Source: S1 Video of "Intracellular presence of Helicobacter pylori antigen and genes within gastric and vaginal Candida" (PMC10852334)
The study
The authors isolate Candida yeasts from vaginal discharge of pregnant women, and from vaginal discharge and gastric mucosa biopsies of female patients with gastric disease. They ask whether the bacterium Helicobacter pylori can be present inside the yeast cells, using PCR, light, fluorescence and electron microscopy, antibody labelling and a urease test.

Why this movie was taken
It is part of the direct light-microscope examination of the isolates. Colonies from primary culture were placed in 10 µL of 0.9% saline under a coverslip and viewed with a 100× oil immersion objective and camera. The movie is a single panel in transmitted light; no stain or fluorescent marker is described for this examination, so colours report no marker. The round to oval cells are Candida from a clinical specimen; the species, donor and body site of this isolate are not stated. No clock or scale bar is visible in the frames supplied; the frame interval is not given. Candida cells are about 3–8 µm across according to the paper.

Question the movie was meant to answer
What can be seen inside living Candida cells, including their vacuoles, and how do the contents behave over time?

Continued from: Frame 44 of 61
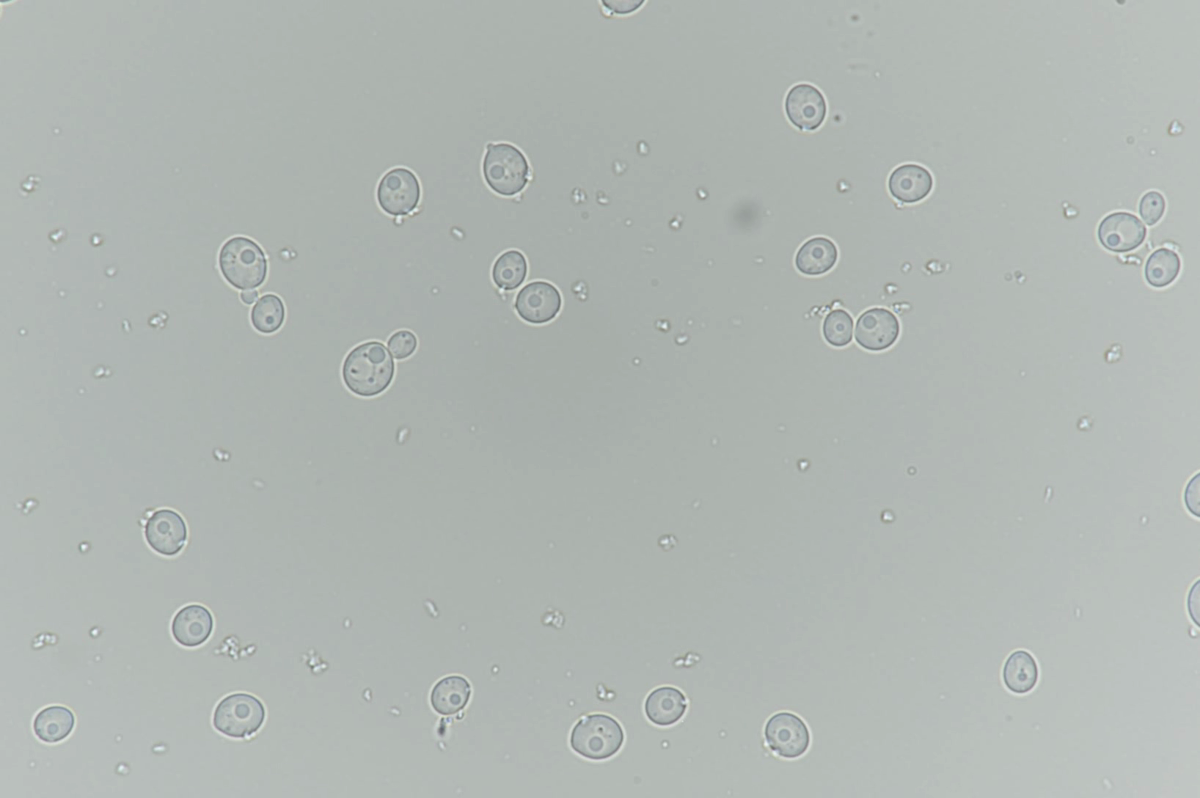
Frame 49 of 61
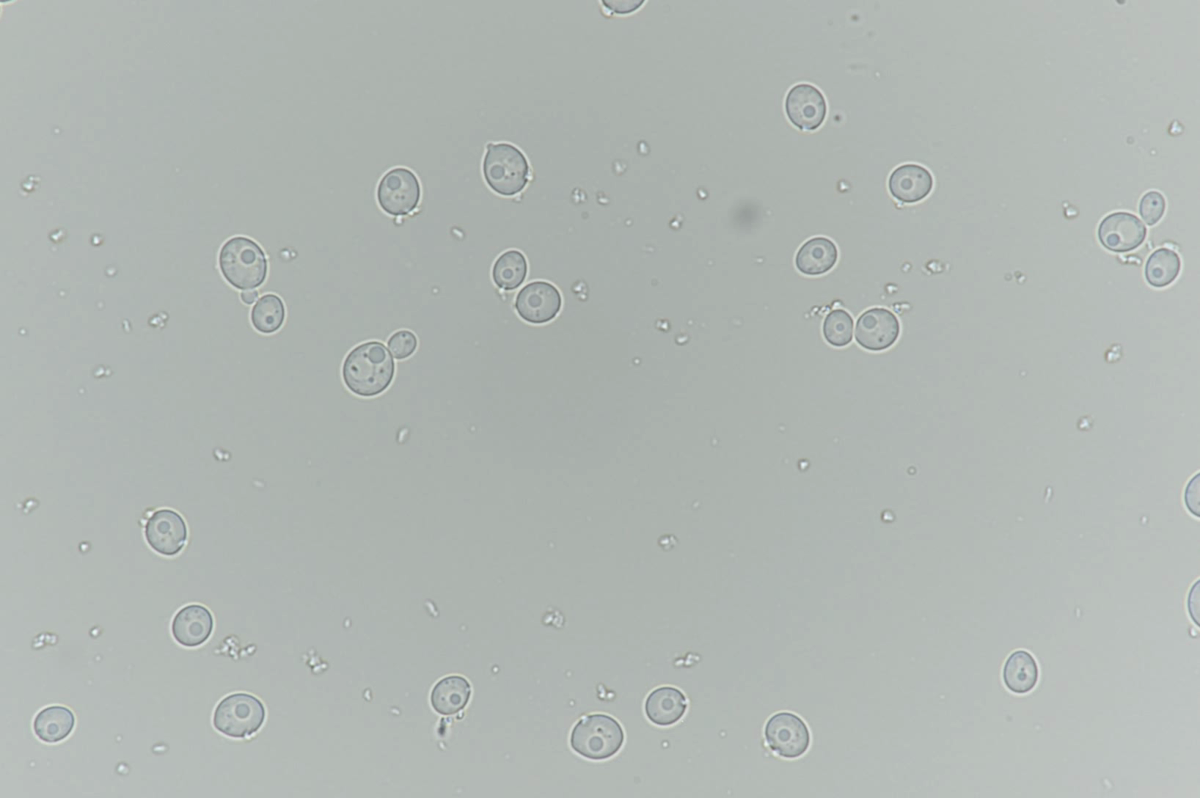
The mobile granule in the large budded mother keeps reorienting beside the side wall, then shifts slightly along it. It begins dark and elongated, lying nearly crosswise, becomes slanted, then looks compact and dark in the middle of the interval, and ends drawn out on a slant again. Its small displacement toward the bud end comes late, by no more than about its own width, so it resembles the earlier excursion that was later reversed. The elongated outline keeps returning after compact phases, which fits one rigid, longish body tumbling by thermal jostling in vacuolar sap, though tilting through focus contributes.

A contact that lets the body both turn and slide is probably weak or flexible, or the membrane may simply limit its range. The neighbouring granules and the smooth round body hold their places, and no bud visibly grows. A short rod and joined polyphosphate granules remain equally possible, and neither swimming nor transport is shown.

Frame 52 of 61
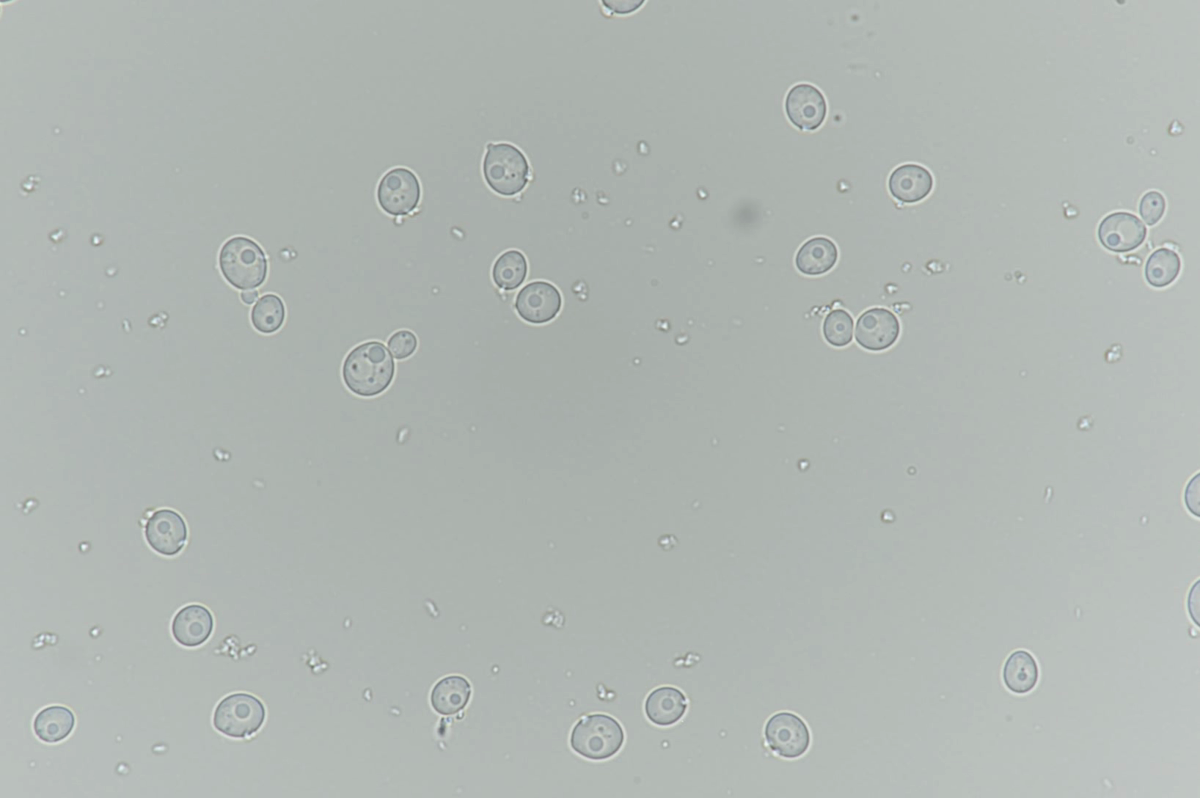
The mobile granule in the large budded mother has turned again without leaving the side wall: it starts drawn out on a slant and ends darker in the middle, more compact and nearly upright. Its centre creeps along the wall by less than half its own width, continuing the slight shift toward the bud end before it stalls. This fits a longish body tumbling by thermal jostling in vacuolar sap, with a weak contact, a flexible tether or the membrane itself limiting its range. A change in depth could contribute to the shorter outline.

The egg-shaped cell's granule stays against its round body, and the dark granules in the larger cell of the touching pair stay near the wall, probably still held in dense cytoplasm or on membrane. Thin rod-like particles outside keep their position and orientation. No bud visibly grows, and neither swimming nor the mobile granule's identity is established.

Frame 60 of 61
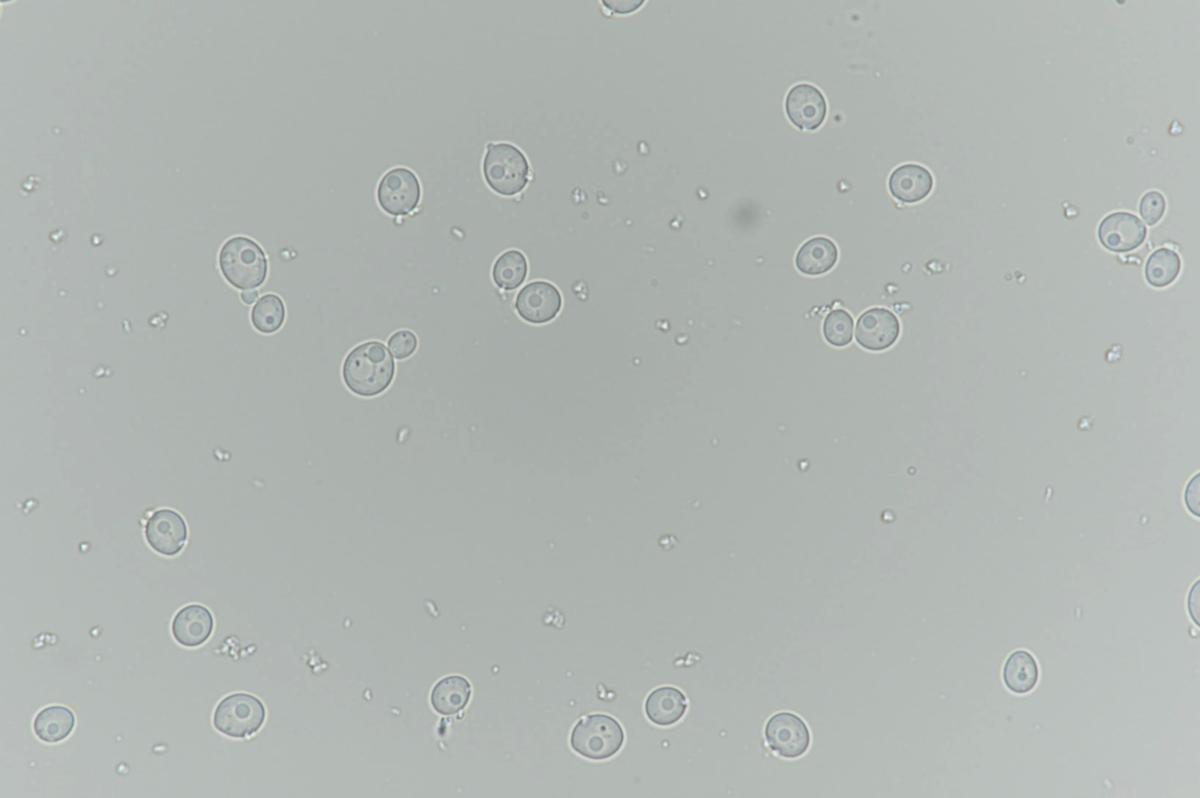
The mobile granule in the large budded mother keeps tumbling and, late in the interval, takes another small step away from the side wall toward the bud end. It starts dark and compact, then turns slim and almost vanishes while staying beside the wall, before darkening again and ending displaced by about its own width. The near disappearance goes well beyond the slight softening of the image, so the body probably dipped out of focus. Similar earlier excursions stalled or reversed, so thermal jostling in vacuolar sap, limited by the membrane or a weak, flexible contact, still explains it better than transport toward the bud.

The neighbouring granules and smooth round body hold their places, and no bud visibly grows. In the large oval cell with a particle on its wall, the roundish granule also shifts a little and ends much darker. Near the movie's end, loose bodies are thus moving locally in several yeasts, without sustained travel. That fits passive inclusions, such as polyphosphate granules, as well as bacterium-sized bodies; neither identity nor viability can be read from this motion.

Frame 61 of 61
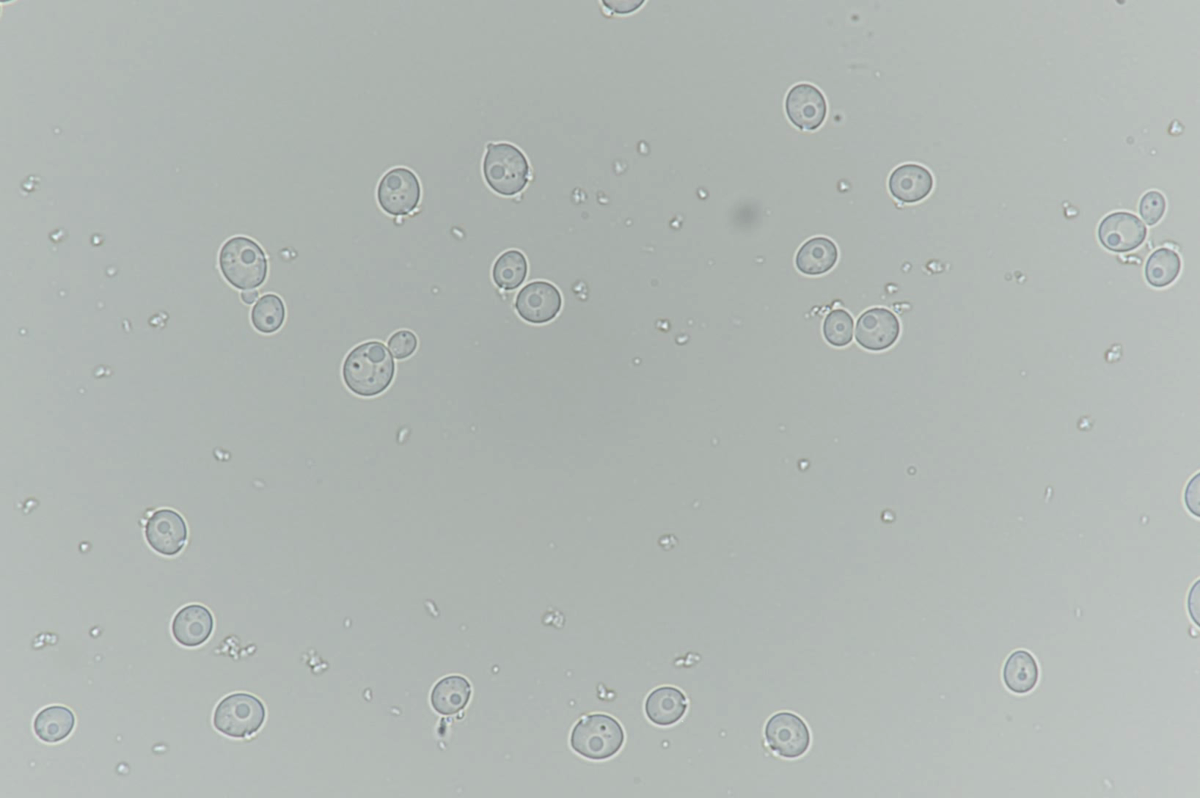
The mobile granule in the large budded mother turns once more in the final step and stays near where its last small excursion left it. Its outline goes from nearly upright to broader, darker and more slanted, while its centre moves by less than its own width and, if anything, slightly away from the bud end. The earlier step has not become travel toward the bud, as expected if thermal jostling keeps turning a longish body in vacuolar sap near a membrane or on a flexible contact. A slight change in depth could add to the darkening.

The neighbouring granules, the smooth round body and the bud hold their places, and the neck-side granule that faded from the bud has not come back into view. The movie ends with resting yeasts in which most inclusions are held. The mother's granule has moved most, but smaller loose granules have also wandered in several other cells. It shows that such bodies can shift within a limited space, but not whether any is a bacterium or a polyphosphate body, nor whether any is alive.

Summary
Candida yeasts keep their contents in walled cells that divide by budding. Dense cytoplasm or membranes hold most inclusions still, whereas a particle in watery vacuolar sap can jostle by Brownian motion. From frame 1 to 61 the yeasts stayed intact, no bud visibly grew or separated, and no cell clearly swelled or shrank. The movie may simply be short compared with growth, so this does not show that growth had stopped.

The largest movement was of one dark granule inside the large budded mother. It shifted toward the side wall by frame 5, turned and slid there through frame 27, stepped toward the bud at frame 28 and was back at the wall, beyond its old place, by frame 37. It looked elongated in frames 16–17, 33, 39–45 and 54–56, and made another small excursion by frame 60. Its typical step was about 3% of the mother's diameter, against well under 1% for the granules beside it, and its spread levelled off near a tenth of that diameter. A confined random walk explains this best. Smaller loose granules wandered or bobbed in at least three other cells, and the bud's neck-side granule faded from view by frame 13.

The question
The movie answers this partly. Living or recently living yeasts, whose viability was not tested, contain smooth round bodies and small dark granules, and most of these stay still. A few granules in several cells turn, bob or shift within a confined space, seen best in the large mother in frames 1–5, 27–28, 33–37 and 52–60. The paler area around the mother's granule may be a vacuole, but no membrane marker confirms that.

The movie does not show whether any granule is H. pylori, another bacterium or a polyphosphate body. In other work, bodies changing position in Candida vacuoles were identified as H. pylori with added molecular and viability tests [PMC9139145]. Here the elongated outline fits a short rod or joined granules, and the reversing steps need no swimming. Movement alone proves neither bacterial identity nor life.

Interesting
1. Mobility differs between inclusions in one cell: one granule tumbles while its neighbours stay still (frames 1–61), and a separate oval cell shows the same contrast between two adjacent granules (frames 18–19). They may occupy vacuole and cytoplasm respectively. I am fairly sure of the difference, less of the cause. A vacuolar membrane dye, a polyphosphate stain and timed tracking before and after energy depletion would test compartment, content and passive motion.

2. The bud's neck-side granule is dark through frame 8, fades by frame 13 and does not return, while its far-side granule stays dark and creeps slowly along the wall. It may have sunk out of focus or been broken down. The fading is clear; the cause is a guess. Imaging through the bud's depth would separate these.

3. Most yeasts hold a smooth round body, which in the large mother lies beside the bud (frames 1 and 61). It could be a nucleus near the neck, a vacuole or a lipid inclusion. Its presence is clear; its identity is a guess. DNA, vacuolar and neutral-lipid dyes in the same cells would separate these.

4. Small particles touch some yeast walls and keep their places throughout. This could be bacterial adhesion, shared attachment to the glass, or debris. I am confident of the contact but unsure of binding. Gentle flow would test attachment, and species-specific FISH with a viability stain would test identity and life.

